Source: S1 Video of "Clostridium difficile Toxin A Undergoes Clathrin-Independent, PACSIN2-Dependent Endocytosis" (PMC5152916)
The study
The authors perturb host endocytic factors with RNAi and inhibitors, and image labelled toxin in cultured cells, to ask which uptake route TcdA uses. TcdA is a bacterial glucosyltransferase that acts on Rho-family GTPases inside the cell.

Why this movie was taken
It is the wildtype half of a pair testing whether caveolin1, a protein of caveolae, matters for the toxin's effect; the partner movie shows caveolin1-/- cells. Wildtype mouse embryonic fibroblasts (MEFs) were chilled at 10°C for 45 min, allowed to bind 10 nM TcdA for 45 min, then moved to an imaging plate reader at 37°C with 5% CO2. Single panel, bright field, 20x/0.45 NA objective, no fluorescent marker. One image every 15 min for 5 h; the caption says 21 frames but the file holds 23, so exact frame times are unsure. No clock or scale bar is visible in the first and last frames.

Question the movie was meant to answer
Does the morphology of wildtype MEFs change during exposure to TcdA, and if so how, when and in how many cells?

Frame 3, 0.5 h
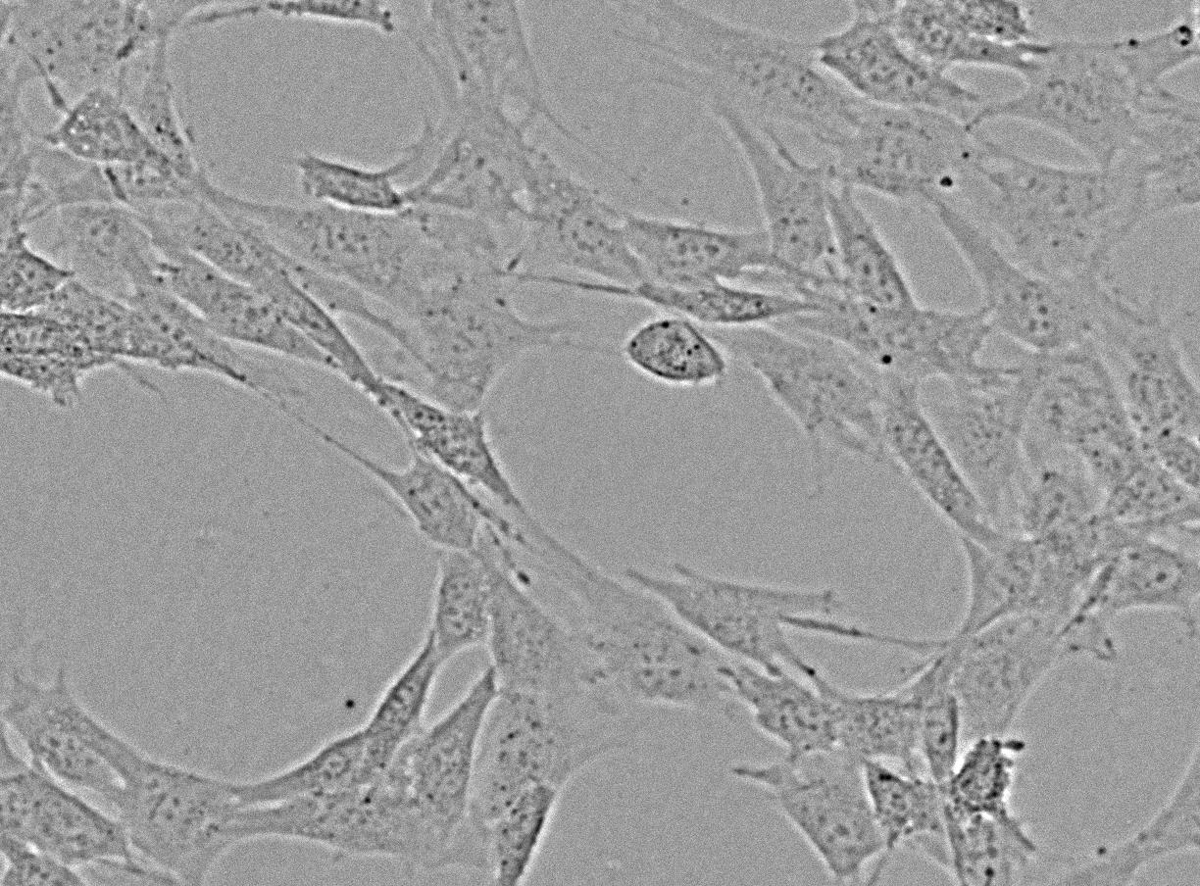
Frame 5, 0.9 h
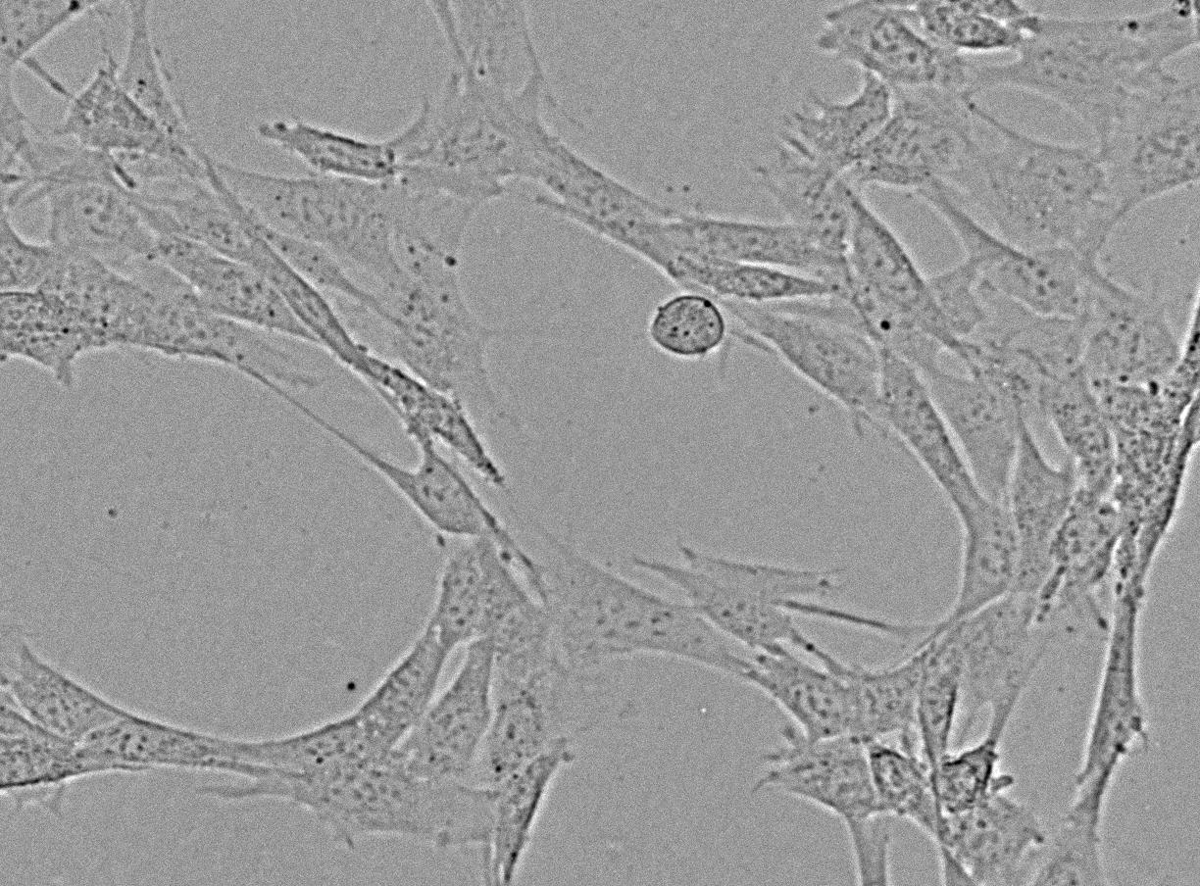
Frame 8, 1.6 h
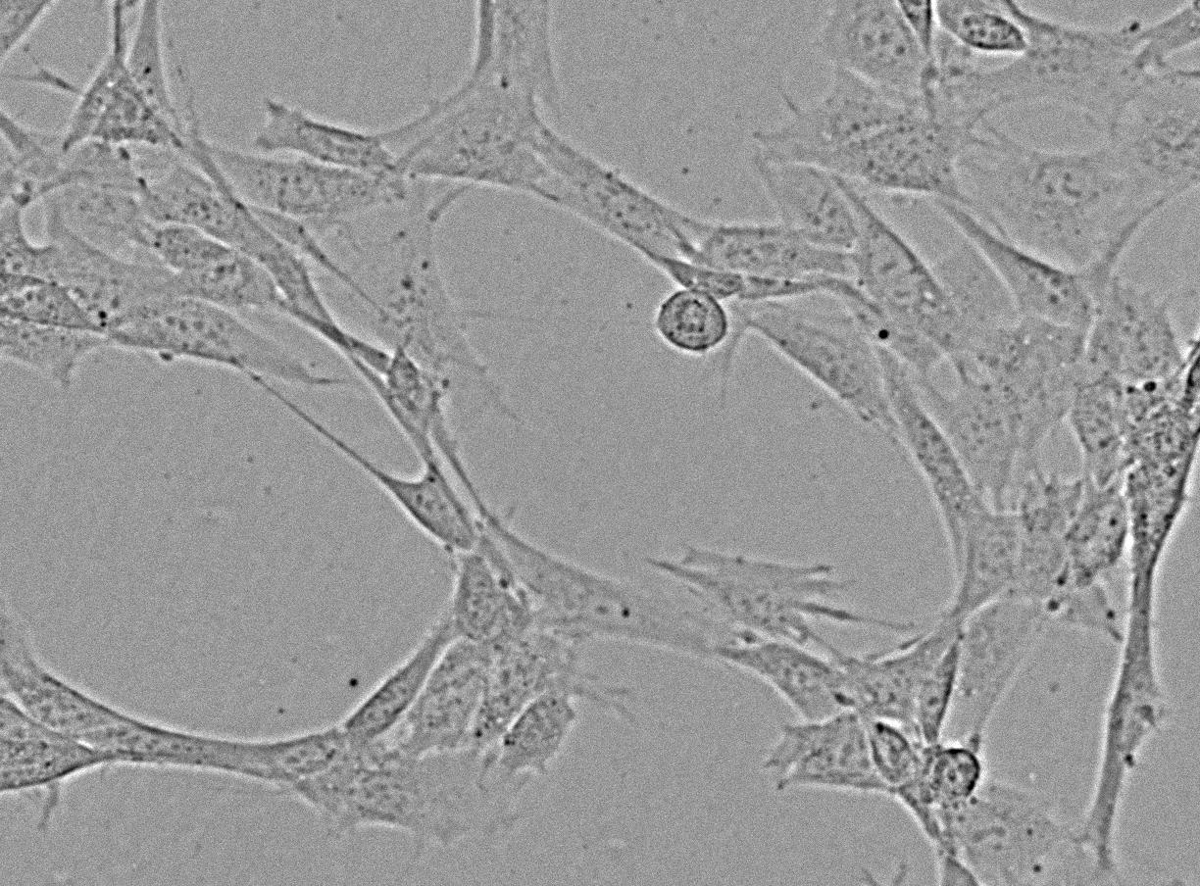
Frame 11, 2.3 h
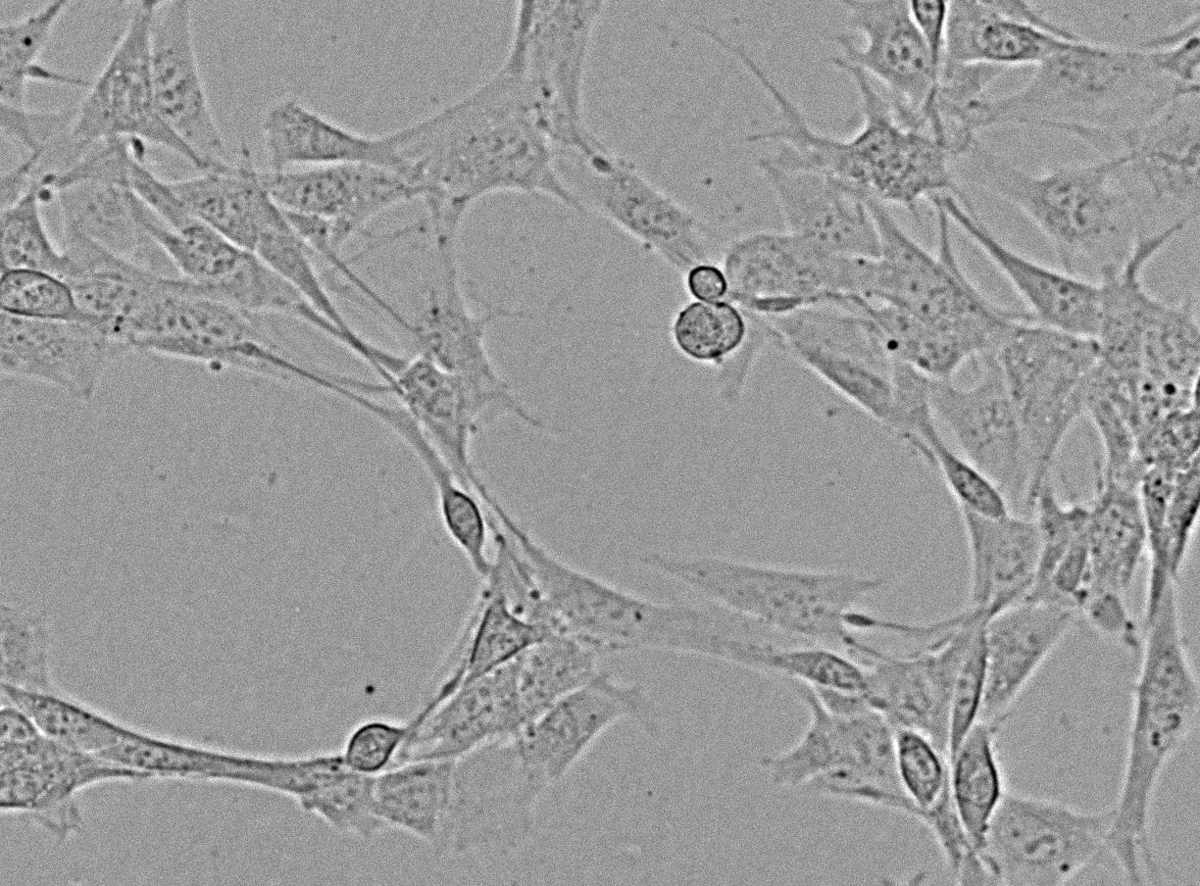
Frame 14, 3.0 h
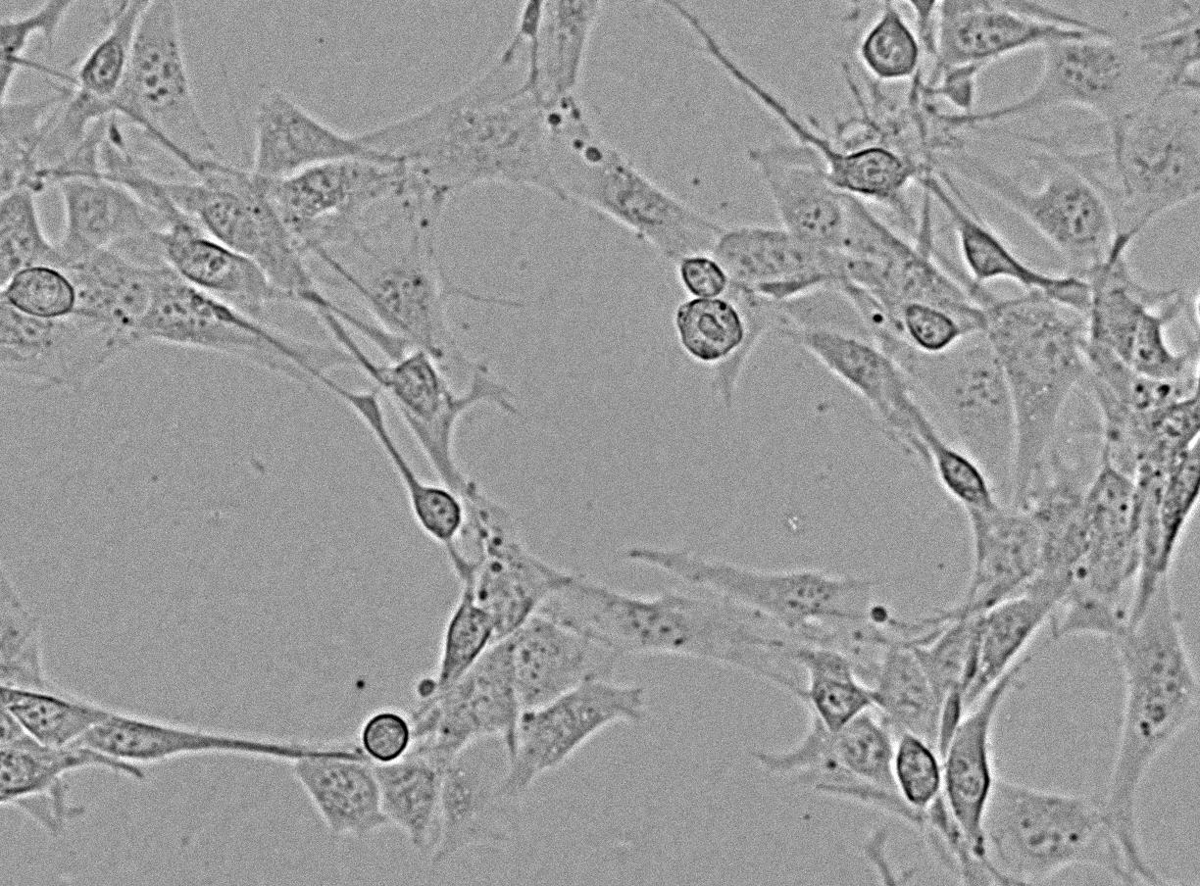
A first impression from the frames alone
One sphere stays undivided for over two hours, becomes two-lobed, then spreads as a single cell while its neighbours round. The frames show a cell rounding by 0.5-0.9 h, carrying a compact inner ring on and off until 3.0 h, stretching into two notched lobes at 3.2 h, then flattening with a tail as one cell by 3.6 h. It gains spread area just as most neighbours lose it. Established: mitotic exit rebuilds adhesions, and the cleavage furrow needs active RhoA. Inference: a prolonged mitosis followed by furrow regression could leave a binucleate cell. If so, furrowing may reveal loss of Rho function before the adhesions of the same cell fail. Its respreading also suggests that usable Rac or Cdc42 remained at about 3.5 h, so the GTPases may not all be lost together.

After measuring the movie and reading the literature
Toxin-treated cell seems to start dividing, then fails
In a dish of mouse fibroblasts exposed to a C. difficile toxin, one large cell stays round for about two hours, is notched on one side as if starting to divide, loses the notch and flattens again as one cell while its neighbours are rounding up.

The control that matters most is missing: no movie without toxin exists, and nothing marks the chromosomes. What follows rests on 1 cell in 1 movie and does not repeat in the partner movie (0 of 25 tracked spheres).

Most fibroblasts here pull in and become spheres, few before 2.5 h and most after 3.5 h. One cell runs the other way. It rounds in the first hour, when strict detection finds no other sphere, and stays spherical from frame 5 to frame 14, about 2 h. A compact ring sits at its centre on and off at frames 8-12, and a sharp loop or bar at frame 14. One frame later the cell is stretched into two unequal lobes with a notch on its lower side and blebs in it; the upper side stays smooth. By frame 17 the notch has gone and one cell has spread to at most 1.6 times its frame 14 area. It is 1 of 31 sphere tracks that reverses, but only 4 of the 31 began by frame 14, so the fair comparison is 1 of 4.

The observation is real. Mitosis with a partial furrow that regressed is the best reading, about 0.75. The ring as chromosomes is inferred, and two nuclei could not be resolved. Two things count against it. The cell is larger than the toxin-rounded spheres of its own movie, but 5 of 34 spheres in the partner movie are as large. And two other cells in this field contract early and flatten again, though neither becomes a smooth sphere with a loop and a notch.

Cause is untested. RhoA glucosylation would explain a failed furrow, and neighbours are rounding at that time, but chilling or the spontaneous failures common in cultured MEFs (established knowledge) would also do; I give toxin about even odds. One-sided furrows occur in normal cytokinesis (abstract). That Rac or Cdc42 outlasted RhoA is not tested: the respreading is modest and the cell later contracts with thin processes.

The source paper counts rounded cells; S9 shows start and end images, S10 and Fig 5 plot rounding. The nearest paper I opened reports binucleate HCT-8 cells after 24 h of TcdA or TcdB, attributed to failed cytokinesis, and another states that TcdB blocks the contractile ring through RhoA. Huelsenbeck 2009, on toxin B and cytokinesis, I could not read. Left as new is only the live sequence in one TcdA-treated fibroblast. A histone-marked movie with and without toxin would decide it.

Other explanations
1. Stress or toxin rounding then recovery, no mitosis (about 0.17). For: a blebbing cell at lower right contracts at frames 2-8 and spreads at 9-16, and an upper-left cell flattens again by about frame 9, so respreading is not unique to this cell; large size also occurs among S2 spheres. Against: neither of those two becomes a smooth sphere, and the target has a compact loop and then a midline notch.
2. Mitosis with failure from chilling, light or spontaneous tetraploidisation, not toxin (about 0.5, given mitosis). For: cultured MEFs often become tetraploid (established knowledge); cells were chilled 45 min and held through binding (Methods). Against: the notch appears over 3 h after rewarming, as neighbours round. Cannot be excluded.
3. Complete division with overlapping daughters (about 0.06). Against: one continuous outline at frames 17-22, no separation by 5 h.
4. Two overlapping cells or a jitter artefact (about 0.02). Against: one traceable outline.

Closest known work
Nearest opened: PMC3266197 (D'Auria 2012, passages). HCT-8 cells treated 24 h with TcdA or TcdB show G2/M accumulation and more binucleate cells, attributed to failure to complete cytokinesis. Same: toxins, including TcdA, and the proposed endpoint. Left as new: only a live sequence of notch and regression within hours, in one fibroblast, with the endpoint unconfirmed.
PMC8937036 (2022, passages opened): states that TcdB RhoA glucosylation prevents contractile-ring formation and inhibits cell division, citing Huelsenbeck 2009 and Lica 2011, and that Rac1 glucosylation delays G2-M. Differs: TcdB, and a statement citing others.
Huelsenbeck 2009, 'Inhibition of cytokinesis by Clostridium difficile toxin B and cytotoxic necrotizing factors': title and citations only, not opened; likely the nearest precedent and may already contain such sequences.
PMC1995717 (Ando 2007) and PMC4111676 (May 2014): tried, not in the open collection.
PMC4323251 (D'Auria 2015, opened): impedance time courses; no relevant passage returned for mitosis or cytokinesis words.
PMC12013513 (2025, abstract only): one-sided furrowing occurs in normal cytokinesis (worm zygote), so a one-sided furrow is not in itself abnormal.

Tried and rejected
Low-threshold circle detector: many false circles (20 in frame 1), counts discarded for the strict run (0 at frames 1-4, 39 at frame 23). An earlier slower run returned nothing. Small upper sphere as a daughter: rejected. A reversing sphere in S2: detector dropout. Large size as a sign of mitosis: not specific, 5 of 34 S2 spheres are 62-74 px. 'Only 1 of 31 tracks reverses' as strong evidence: weakened, since only 4 of the 31 began by frame 14. Column width scan: informative only at frame 15. Binucleation after frame 17: not resolvable.

